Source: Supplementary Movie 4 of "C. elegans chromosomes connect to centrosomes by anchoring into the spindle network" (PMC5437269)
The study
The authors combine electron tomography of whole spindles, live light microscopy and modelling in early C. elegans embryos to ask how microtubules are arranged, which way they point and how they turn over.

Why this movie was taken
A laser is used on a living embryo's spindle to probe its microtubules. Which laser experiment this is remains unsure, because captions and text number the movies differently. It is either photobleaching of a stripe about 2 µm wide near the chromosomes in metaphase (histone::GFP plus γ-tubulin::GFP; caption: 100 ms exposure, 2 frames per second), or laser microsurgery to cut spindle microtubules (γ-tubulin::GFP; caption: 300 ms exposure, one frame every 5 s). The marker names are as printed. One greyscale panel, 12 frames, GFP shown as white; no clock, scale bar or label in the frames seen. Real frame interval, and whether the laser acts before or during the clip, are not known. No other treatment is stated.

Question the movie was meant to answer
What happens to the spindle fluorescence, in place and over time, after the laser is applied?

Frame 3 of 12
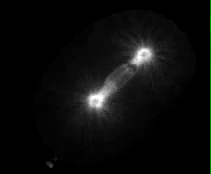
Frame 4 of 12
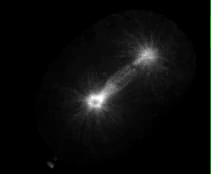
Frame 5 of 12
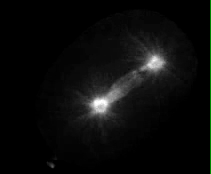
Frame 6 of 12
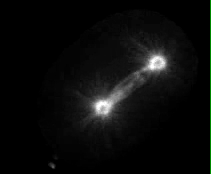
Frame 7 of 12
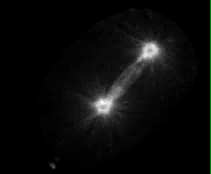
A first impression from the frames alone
The wounded pole loses and regains its ring once per rocking cycle, suggesting a three-dimensional loop rather than a flat swing. Seen: the wounded centrosome has a clear ring in frames 3, 6-8 and 11-12. It is blurred or only partly resolved in frames 4-5 and 9-10. The blurred spells are about five frames apart, which is the rocking period, and each comes as the pole starts the same transverse stroke. The opposite stroke (frames 6-8) stays sharp, although it is just as fast. The partner keeps its ring while the wounded one is blurred (frames 4 and 9). Inference: depth and sideways position vary with a phase offset, so the pole follows an elliptical path. Cortical pullers would then be winning in turn around the circumference, not only on two sides. The notes treated each blur as an isolated tilt; its recurrence at one phase is the new point. Only two cycles are available.

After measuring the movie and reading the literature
Cut spindle pole twice dips out of focus
In one worm embryo with a laser-cut spindle, the rocking pole beside the cut twice seems to slip out of the imaged plane as it starts the same sideways stroke, but two dips in one flat movie cannot show that it travels round a three-dimensional loop.

The tests that would settle this cannot be run: the movie has one focal plane, one cut embryo and about two rocking cycles. What follows is about that one pole.

In the one-cell worm embryo the spindle poles rock from side to side in anaphase, pulled by motors at the cell cortex (established knowledge). Here a gap opens beside the upper pole at frame 3, where signal falls from 125 to 68. This fits the microsurgery in the text, not the printed bleaching caption.

The observation holds, 2 dips of 2. The pole loses its ring in frames 4-5 and 9-10, and loses light: 0.70 and 0.73 of its partner, against 0.98 ± 0.03 in other frames. Against the first reader, frame 11 is still weak, and the partner's ring weakens in frames 2, 5 and 8, though its light stays steady (3.4%).

Focus drift would have dimmed the partner too. Dimming does not follow step size (r = 0.01). Bleaching should not recover and repeat. A simulated shell loses its ring and a similar amount of light when shifted about 1-1.5 µm in depth (assumed scale), and the spindle is dimmer toward this pole in both dips, slightly so in frame 9. In-plane blur with 16-20% light loss fits the radial profiles too. The best account, about 80%, is that the pole partly leaves the plane.

The loop is unproven. Dimming tracks sideways velocity (r = -0.81) and not same-frame position (0.16), as a loop would. But it also tracks the previous frame's position (0.72), so a slightly lagging tilted swing remains possible. The observed timing is the best of 36 placements of two dips, yet once the first dip is taken as given it is only the best of five, with another nearly as good. Shifted copies of the data correlate up to 0.75. A loop centred on the plane should blur twice per cycle, and this blurs once. The first dip follows the cut by one frame. In the uncut EBP-2 movie, 1 of 2 poles dips once, by about 17%, without recurring, so a cut is not needed. Cortical pullers were not examined.

The source passages, Figs 4 and 6 and supplement pages read show nothing on this. A tracking paper already warns that the two centrosomes cannot always be kept in one focal plane during oscillations (PMC3998942). What is left as new is the shared phase of two dips in one embryo: a hint for z-stacks to test.

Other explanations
The first three are accounts of why the pole leaves the plane.
1) Two irregular depth wobbles that share a phase by chance: about 50%. For: two events only; placement conditional on the first dip is 1 of 5; uncut pole dips once without recurrence. Against: best of 36 placements; similar size and recovery.
2) First dip a kick from the cut, second natural rocking: about 20%, overlaps with 1. For: axial signal beside the pole falls from 125 to 68 at frame 3, one frame before the first dip. Against: frame 9 looks alike with no new gap in the axial profile.
3) Flat swing in a plane tilted to the image: about 15%. For: dimming follows the previous frame's position (r=0.72), so with six frames per cycle a small lag would mimic a velocity relation. Against: same-frame position r=0.16.
4) Change in centrosome shape in late anaphase: about 10% as main cause; may contribute in frames 10-12, where the outline is squarish. Against: ring and light recover by frames 6-8.
5) Laser bleaching in frame 4: under 10%; recovers in two frames and a second dip follows without a visible cut.
6) Motion blur under 3% (r=0.01); stage drift under 5% (partner steady); saturation under 5% (no saturated pixels of U in frames 4, 5, 9, 10).

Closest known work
Nearest: PMC3998942 (passages opened), a tracking method for Caenorhabditis spindle poles. It says it is sometimes impossible to have both centrosomes in one focal plane, especially in the oscillation phase. Same: a pole leaving focus during rocking. Differs: DIC, uncut, a caveat with no phase measured. Left as new: only that, in 1 cut embryo, 2 of 2 dips begin at the same point of the swing.
PMC7511230 (passages opened): 3D time-lapse DIC of about 10,000 embryos and 3D simulations; passages returned describe no circular or elliptical orbit. Its data could test the idea.
PMC11297845 (passages opened): model of pole oscillation; passages returned describe no orbit.
PMC5071606 and PMC13712525 (keyword searches): no depth or orbit statement found.
PMC3664713 (attempted): not in the open collection.
PMC7147112 and PMC13643532 (abstracts only): centrosome deformation and flattening at mitotic exit, relevant to rival 4.

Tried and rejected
Ring dip from an unconstrained best centre was noisy, so replaced by a sector score and total light. Step size as cause: r=0.01. Stage drift: partner, outside body and outline steady. In-plane blur: fits the radial profile only with 16-20% loss of light. Permutation p=0.04 not relied on because it ignores autocorrelation; replaced by placement of two dips. Spindle shortening as a depth measure not used: inferred change for 1.5 µm depth over about 20 µm is under 1%. Uncut movie: one dip at one pole, not phase-locked; poles saturated early, so dip size is a lower bound. Searches for 3D, circular or elliptical spindle orbits: none found.

